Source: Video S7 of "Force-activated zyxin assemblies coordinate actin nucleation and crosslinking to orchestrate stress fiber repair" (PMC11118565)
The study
The authors rebuild actin-myosin bundles from purified proteins, damage them, and test what zyxin, VASP and α-actinin do there. They make comparable damage in living cells.

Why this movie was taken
It compares locally damaged stretches (strain sites) in both systems, in several clips. The first shows a purified bundle with myosin VI and ATP, cut by a 405 nm laser and filmed by TIRF every 2 s: 100 nM zyxin (JF646), 50 nM VASP (JF549), 100 nM unlabelled α-actinin, 1 µM G-actin (30% ATTO 488), 4 µM profilin. Rows: merge (actin cyan, zyxin magenta), then zyxin, VASP and actin in inverted grey (darker is brighter signal). Cell clips show laser-damaged stress fibers in zyxin−/− mouse embryonic fibroblasts expressing zyxin-mNeonGreen and F-tractin-mScarlet (F-actin), by Airyscan every 10 s. Rows in the last clip: merge, actin (colour intensity scale), zyxin (inverted grey). Middle clips were not checked. Clock min:s, separate for each clip; scale bar 2 µm.

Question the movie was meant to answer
After local damage, where and when do the actin and zyxin signals (and VASP, where shown) change along the bundle or fiber?

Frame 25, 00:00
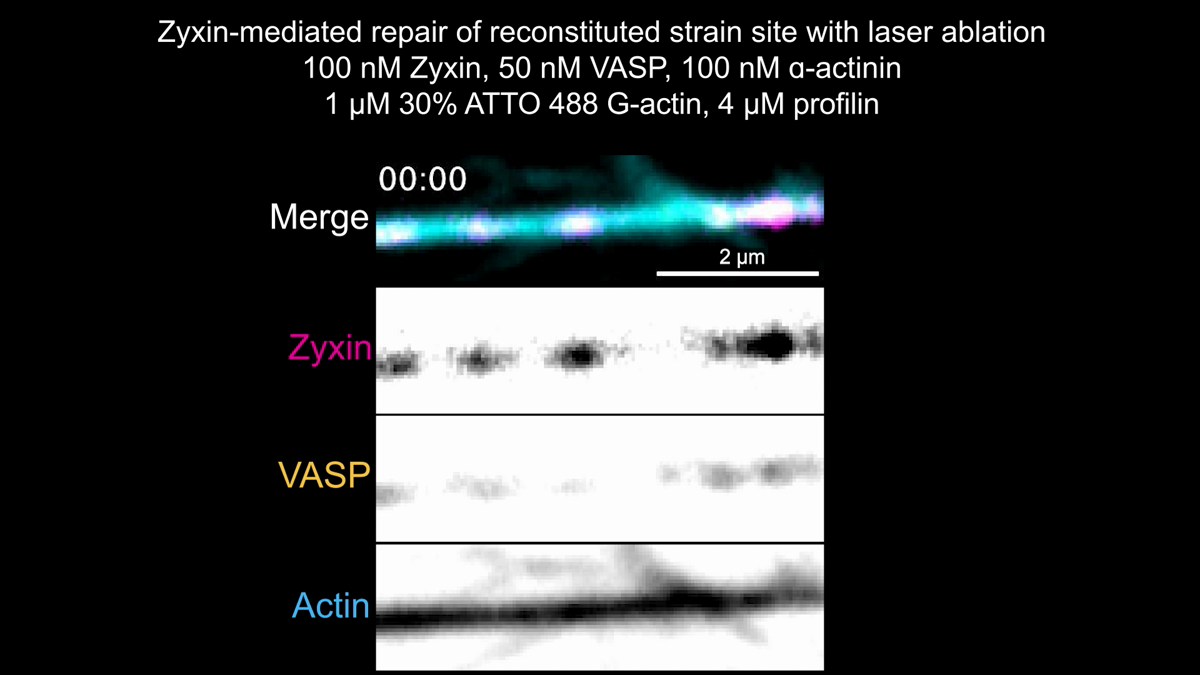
This is a stress-fiber-like bundle rebuilt from purified parts. Actin filaments form the cable, α-actinin can crosslink them, and myosin VI burns ATP to walk toward pointed ends, so filaments pull and slide against one another. In other work, zyxin's LIM domains bind actin filaments under strain, and its proline-rich repeats recruit VASP, which speeds barbed-end growth from profilin-bound actin. Soluble actin and profilin are supplied here, so the raw material for new polymer is present. The laser cut tests whether these few proteins can gather at a weakened stretch and restore its actin without a cell's signalling.

At this moment the bundle is mechanically continuous: actin runs unbroken along its length, with faint, thinner filaments or side bundles splaying from it. Zyxin is already concentrated in discrete patches roughly a micrometre apart, with the largest toward one end, while the actin between them carries little. Having filaments is therefore not enough to hold much zyxin; the patches may mark locally strained spots or self-associated zyxin clusters. VASP is weaker and largely shares these sites, but not in proportion, since one strong mid-bundle zyxin patch has barely any. No actin gap is evident yet, so this serves as the baseline.

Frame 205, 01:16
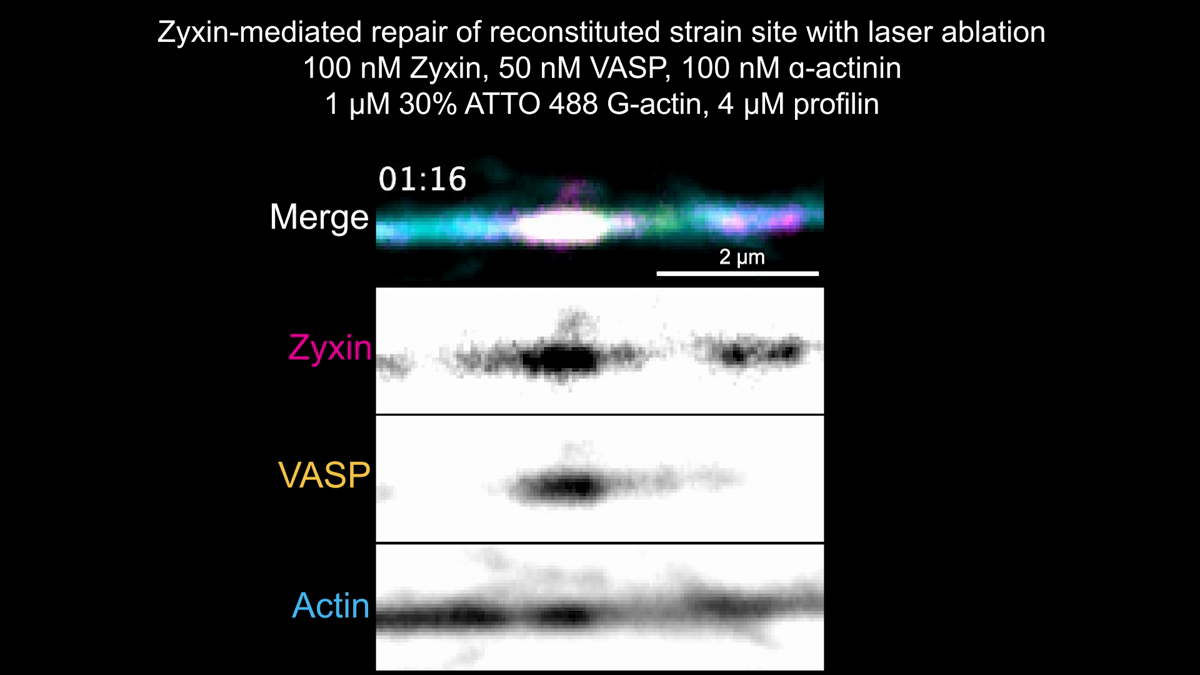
The bundle has been cut, and zyxin and VASP gather at the break almost at once, before actin returns there. At 00:04, the first frame after the cut, a stretch of nearly 2 µm has lost its visible actin, yet zyxin and VASP are already dense over one part of it, at the earlier mid-bundle zyxin patch that held almost no VASP. Actin at that spot rises from about 00:08 and nearly matches the neighbouring bundle by about 01:00.

Recruitment therefore precedes actin recovery. Zyxin probably binds a few overstretched surviving filaments, too sparse to show, and brings in VASP, which elongates barbed ends from profilin-actin. The actin reappears as an island separate from both flanks, which favours local assembly over closing of the cut ends, though unbleached subunits or sliding filaments could contribute. The rest of the gap, with weaker VASP and little zyxin, stays nearly empty until about 00:30 and then fills more slowly, still short of the flanks at 01:16. The zyxin patch is largest near 00:18 and then shrinks by roughly a third, through release or bleaching, while VASP falls little.

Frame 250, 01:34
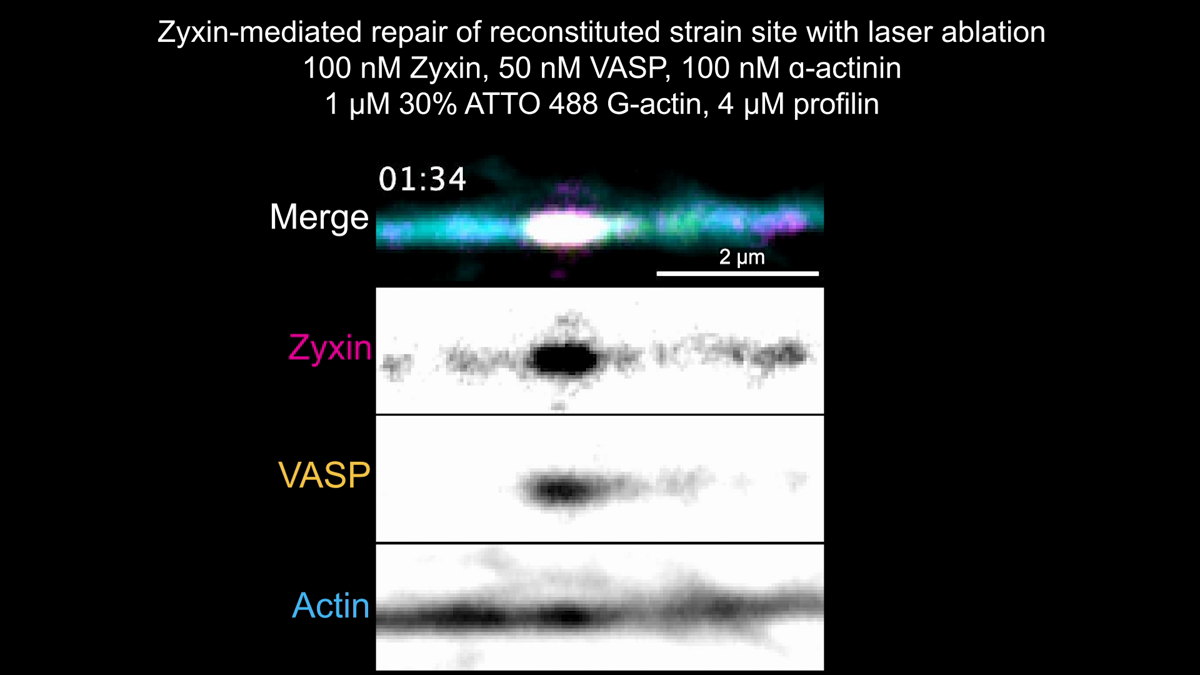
The repaired site is mostly holding steady. Actin at the former break stays close to the level of the adjoining bundle, with no clear further rise, so most of the recovery came before this interval. Zyxin and VASP nonetheless stay locked on the same spot, with no clear further loss of zyxin, so regaining actin has not been enough to release them within these 18 s. The new filaments may still bear strain, or many weak zyxin–VASP–actin contacts may hold the patch together; the movie cannot separate these.

On its weaker side, the damaged stretch still carries less actin, although it keeps filling slightly. VASP there comes and goes over seconds without building a second dense patch, and zyxin stays sparse, consistent with brief VASP binding where little zyxin retains it. The zyxin patch on the flank beyond looks more diffuse at the end, but its signal fluctuates too much to call this a loss.

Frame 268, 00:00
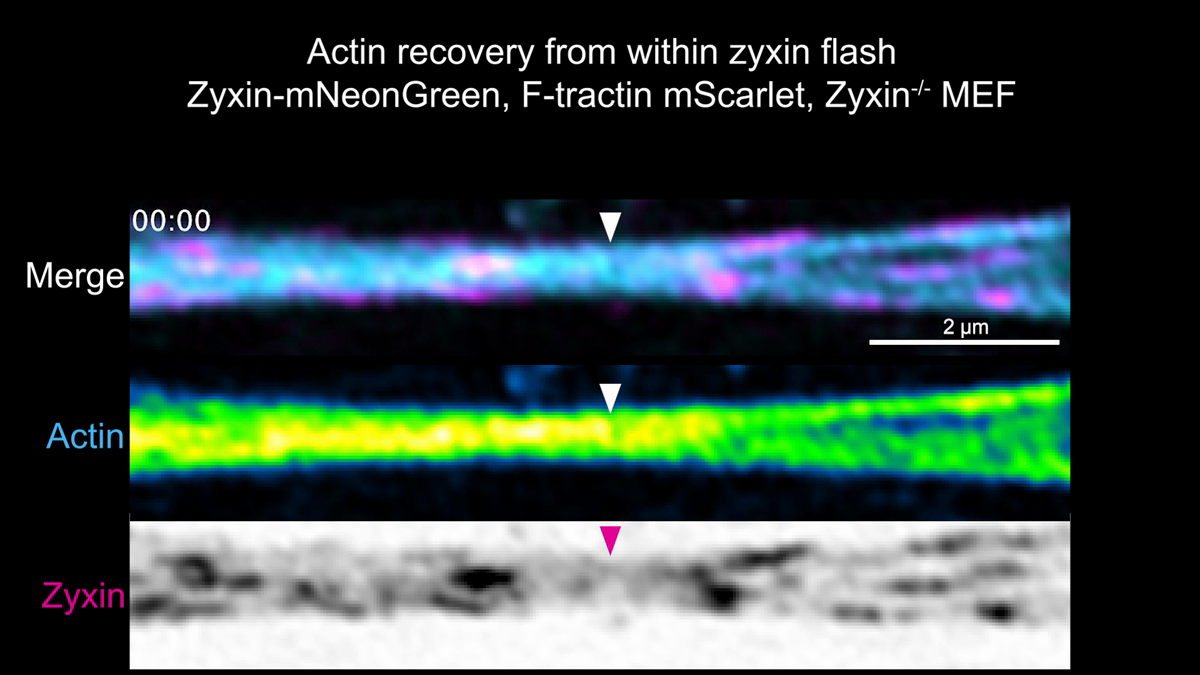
The system is now a living fibroblast, so this is a new baseline and not a continuation of the purified bundle's repair. The stress fiber is continuous: F-actin, reported by F-tractin, runs unbroken through the marked site, dense along one side and separating into finer strands beyond it. In cells, myosin II normally keeps such fibers under tension, with many partners absent from the purified mix. VASP is not imaged here.

Zyxin sits in discrete patches and short streaks along the fiber and its strands. In other work, zyxin shares the α-actinin-rich dense bodies of stress fibers, which probably explains these patches. The marked stretch lies between two strong patches about 2.5 µm apart and holds only weak, diffuse zyxin despite plentiful actin. As in the purified bundle, actin alone does not concentrate zyxin. No break or local zyxin build-up is evident yet, so later accumulation here should stand out as new recruitment.

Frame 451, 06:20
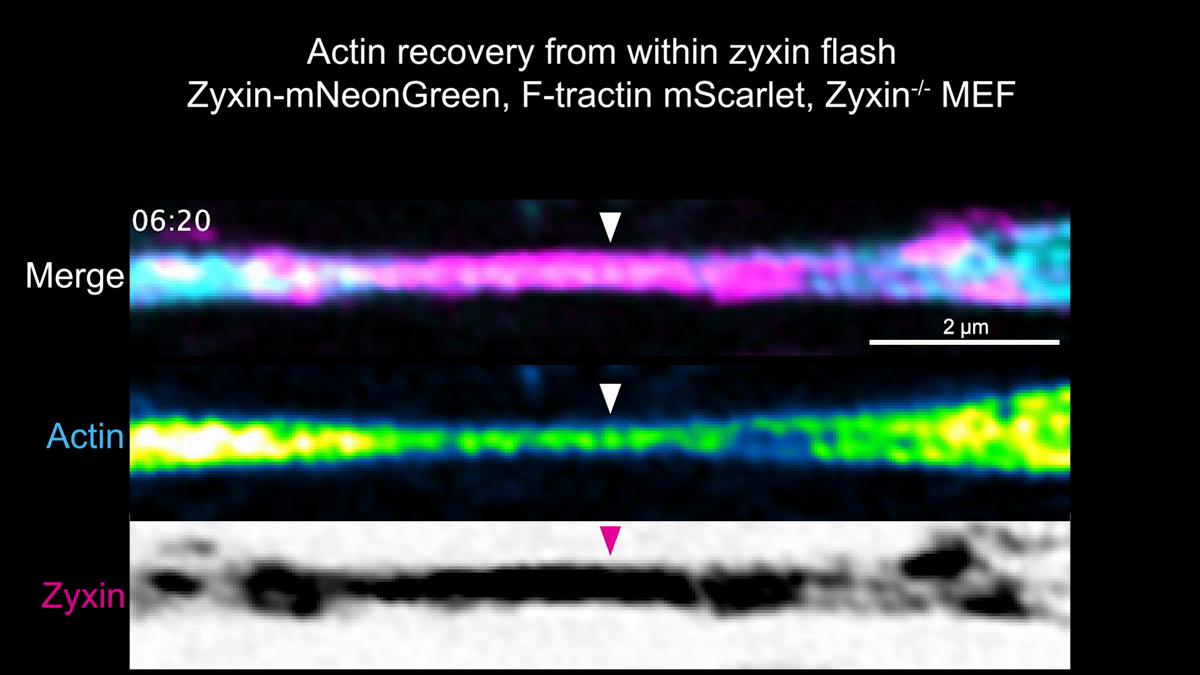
The fiber gives way slowly under its own tension and then refills from inside the weakened stretch. At about 00:30 zyxin dips over roughly 2 µm around the marker, probably laser bleaching, while actin stays continuous; actin beside the marker then thins to a faint remnant by 03:00. The two zyxin patches that bracketed it move apart, if I have tracked them correctly, from about 2.5 µm to 4 µm by 03:00 and 7 µm by 06:20, while actin brightens in the flanks. That fits myosin II shortening the intact flanks and stretching the weak segment.

Zyxin starts to line the thinning segment as faint streaks between 02:30 and 03:00, is dense by 04:10, and then spreads over several micrometres. This build-up on little actin is new recruitment, probably to strained surviving filaments. By 05:20, actin reappears in the middle of the zyxin zone, with dimmer stretches on both sides, and by 06:20 it forms a thin strand joining one flank. As in the purified bundle, this favours local assembly, though filaments bundling together could contribute. The other end remains zyxin-rich and actin-poor, so repair is incomplete.

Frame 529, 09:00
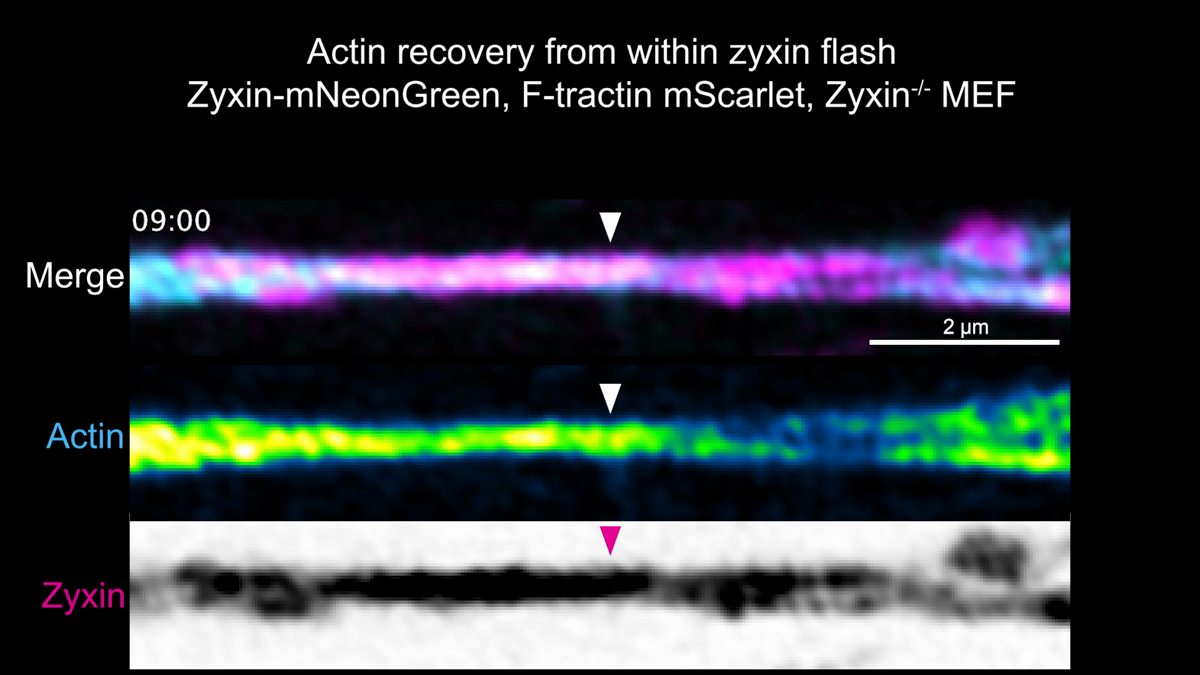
Repair is now lopsided: the fiber regains a nearly continuous actin cable along one side of the zyxin zone, while the weak point persists on the other. Actin inside the dense zyxin core rises gradually from a thin strand until, by 09:00, it approaches the level of the adjoining flank. Zyxin stays dense there, so, as in the purified bundle, recovering actin does not promptly release it. Its early arrival and VASP-driven growth remain the likely cause, though VASP is not imaged.

Beyond the marker, actin is patchy. The edge of the far flank retreats by roughly 0.7 µm and its actin dims, while its large zyxin patch moves outward about 0.5 µm and becomes diffuse. This suggests that myosin tension is still stretching the unrepaired end, although filament loss could contribute. Zyxin now reaches farther into this thinning stretch, but as weaker, broken streaks, probably following newly strained filaments. The fiber remains connected but not fully restored.

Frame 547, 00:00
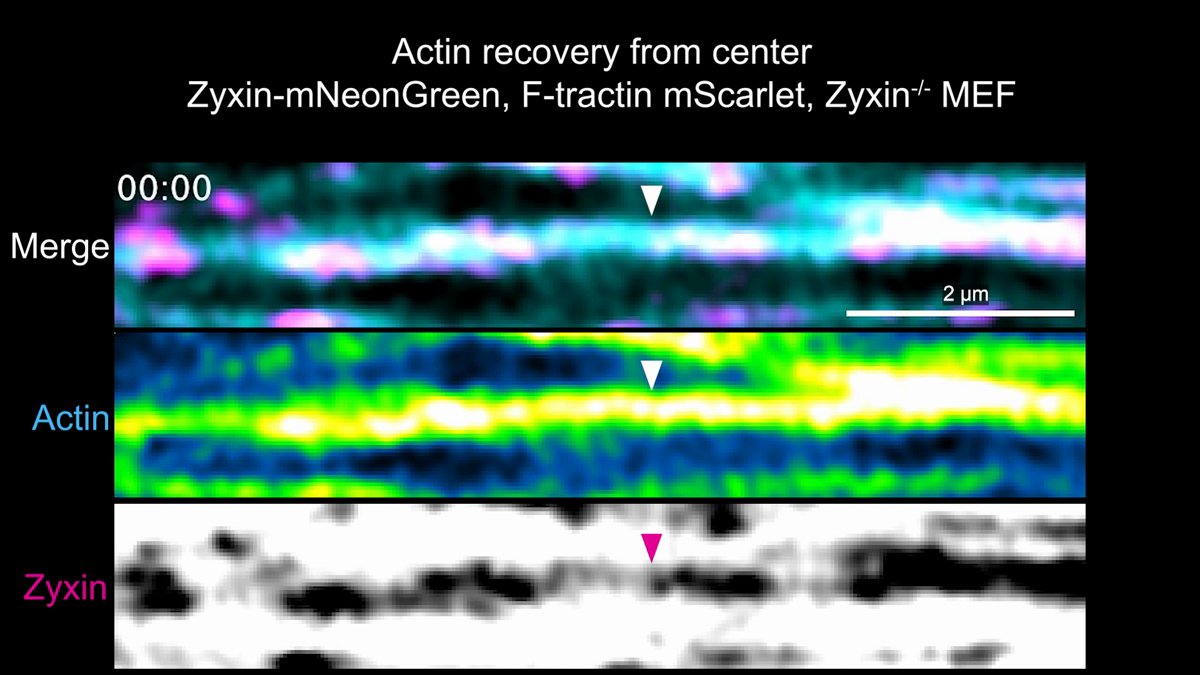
This is a different stress fiber at its starting state, so its full actin cable is not the earlier fiber completing its repair. F-actin runs unbroken through the marked site and thickens on one flank, where a neighbouring strand appears to merge with it. Other actin strands lie alongside, unlike the more isolated fiber before. If they are mechanically linked, they could share myosin II tension and limit how far a weakened segment stretches, but that is a guess.

Zyxin again forms separate patches, roughly 1–2 µm apart, probably at α-actinin-rich dense bodies, and a longer continuous run along the thick flank. The marked point lies at the edge of one patch, next to about 1 µm of actin-rich fiber with only weak zyxin. New recruitment should therefore show as zyxin filling this weak stretch or spreading beyond existing patches. Actin and zyxin on the thick flank are near display saturation, so further gains there could be hidden. No damage is evident yet.

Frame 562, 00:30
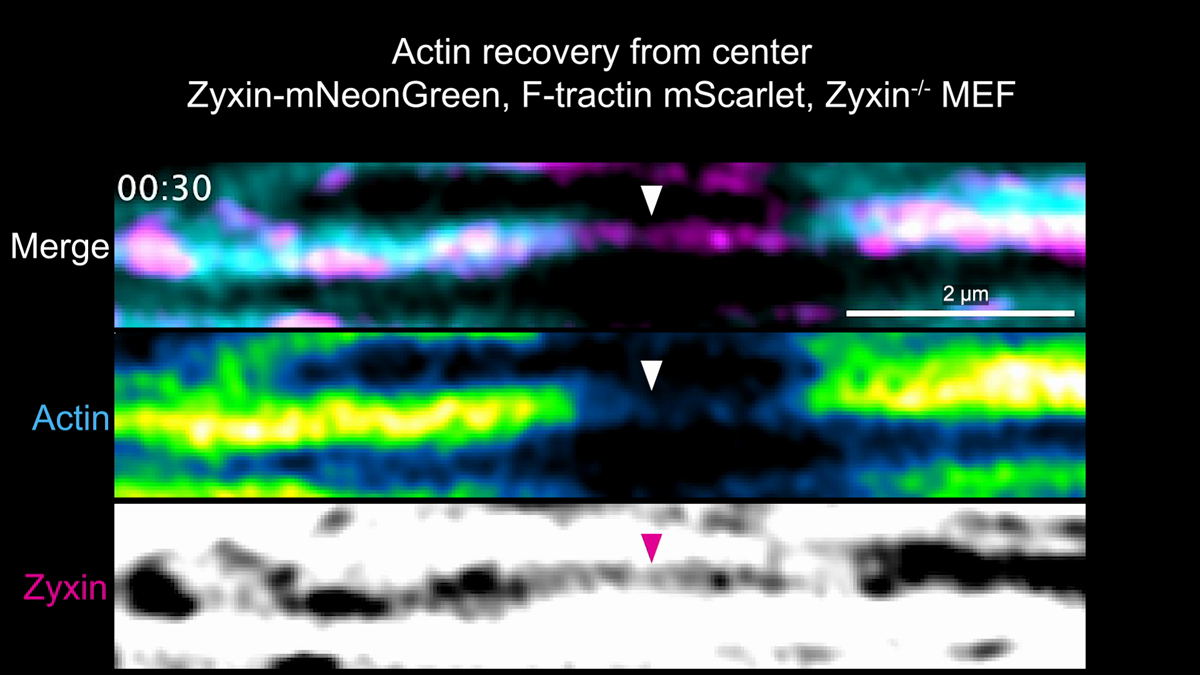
The fiber has just been hit. F-actin is unbroken through 00:20, then by 00:30 about 2 µm of it falls to a faint remnant. This is far more abrupt than the first cell fiber's thinning over minutes. Part of the loss is probably bleached F-tractin rather than severed filaments, because neighbouring strands and the diffuse signal around them darken over the same stretch, and the flanks dim too.

The zyxin patches on both flanks have barely moved, so the fiber has not visibly recoiled. Surviving filaments or links to neighbouring strands probably still carry tension, though 10 s or less may be too short for much retraction.

Zyxin has not yet accumulated. The patch beside the marker fades to thin, broken streaks, through bleaching or loss of its actin support, while the already weak stretch stays weak. These remnants still trace the fiber's path, suggesting that some of its scaffold persists.

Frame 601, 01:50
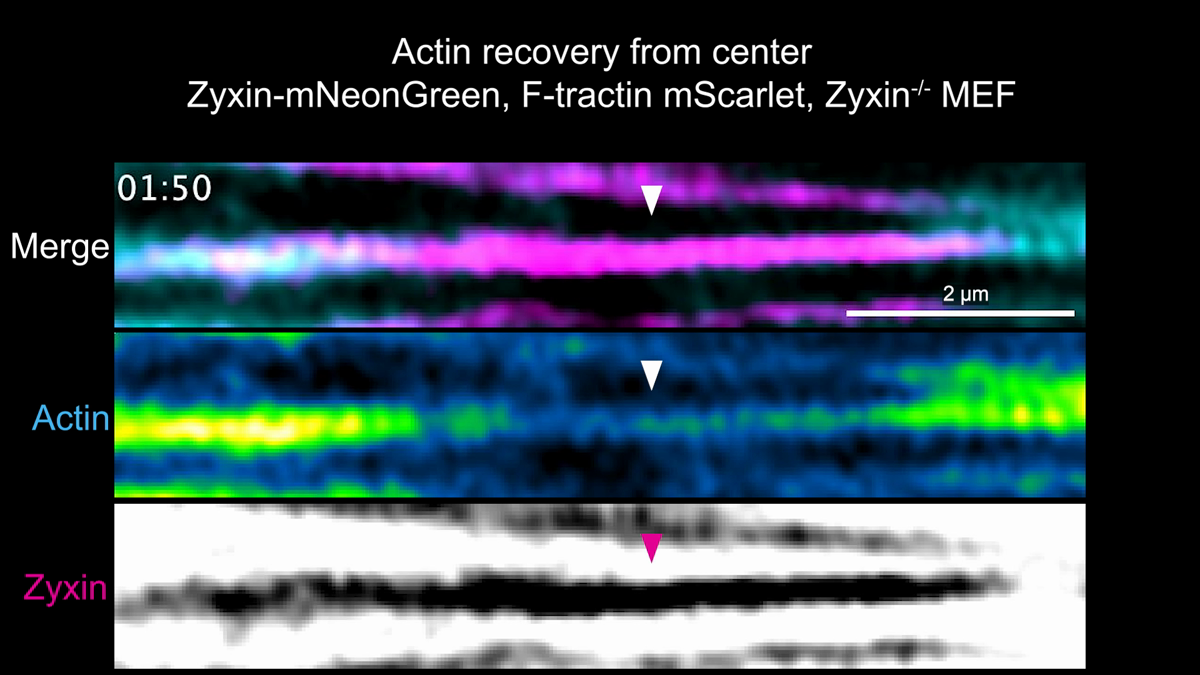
The fiber recoils at its damaged segment and coats it with zyxin well before much actin returns. The actin-poor stretch nearly doubles, from about 2 to 3.7 µm, by 00:40, and then creeps to about 4 µm. In the same 10 s the flanking zyxin patches jump outward by roughly 0.5 and 0.8 µm, so most of the widening is real movement, fitting elastic recoil under myosin II tension, with some filament loss at the edges. Links to neighbouring strands therefore at best delayed the yielding by one frame.

Zyxin fills the streaks I described within about 10 s, forms a dense band by 00:50, then lengthens as the gap widens. Bleaching recovery alone would not push it so far above its starting level. The neighbouring dimmed strands gain zyxin too, probably because they were also damaged or took on load. Meanwhile zyxin fades from the flanks, perhaps because they relax and release it to the strained segment, although some moves outward.

Actin recovery is only starting: a faint thread gains a brief bright spot near the marker at 01:30, then patchy signal toward one flank. It is too weak and variable to say where assembly began.

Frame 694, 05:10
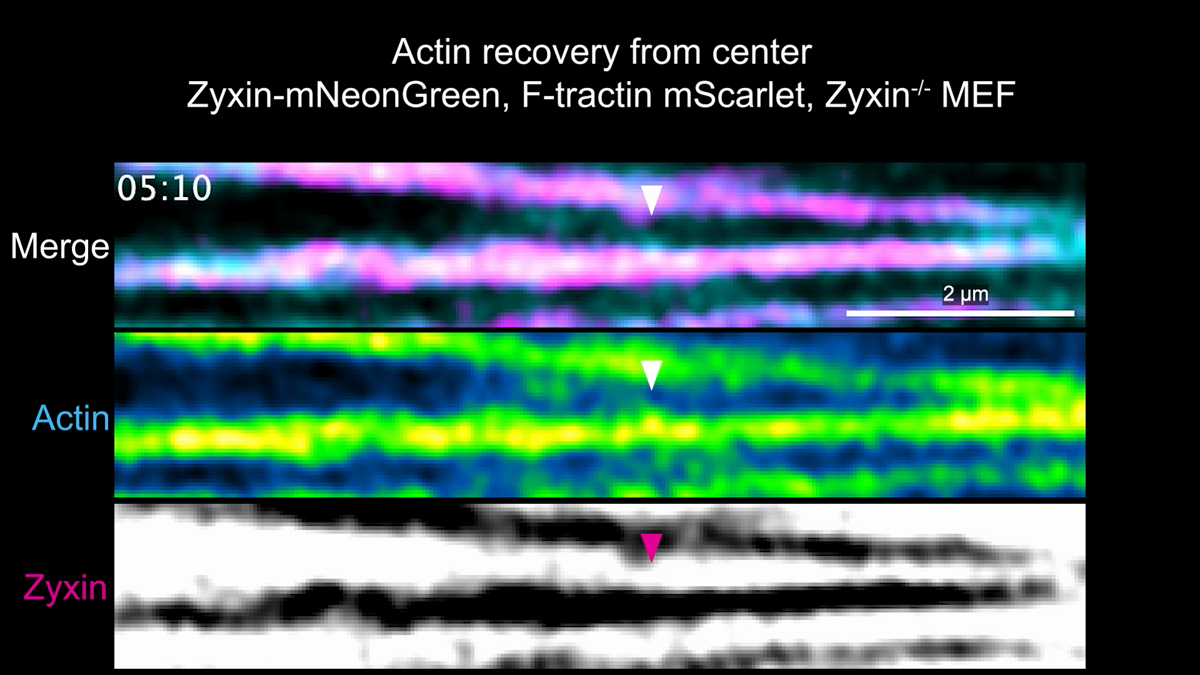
The fiber is now rebuilding actin inside the zyxin-coated segment, and unlike the first cell fiber it reconnects both flanks. Actin is still patchy at 02:20, but by 02:50 a thin strand spans most of the gap. It then thickens more gradually until, by 05:10, its middle nearly matches the flanks.

Actin rises along much of the zyxin zone, first between the marker and the thinner flank, while the half toward the thick flank lags until about 05:00. The leading part stays set off from its flank by a dimmer junction, so no front advances from the cut ends, and the middle finishes brighter than either junction. This favours many local assembly sites, probably VASP-assisted barbed-end growth on surviving filaments. F-tractin exchange or filaments bundling together could contribute, since the surrounding signal recovers too.

Zyxin remains dense as actin returns, though display saturation could hide partial release. The segment lengthens little further, so the new actin may now be sharing the load. Neighbouring strands that gained zyxin also regain actin, repeating the order of zyxin first, actin later.

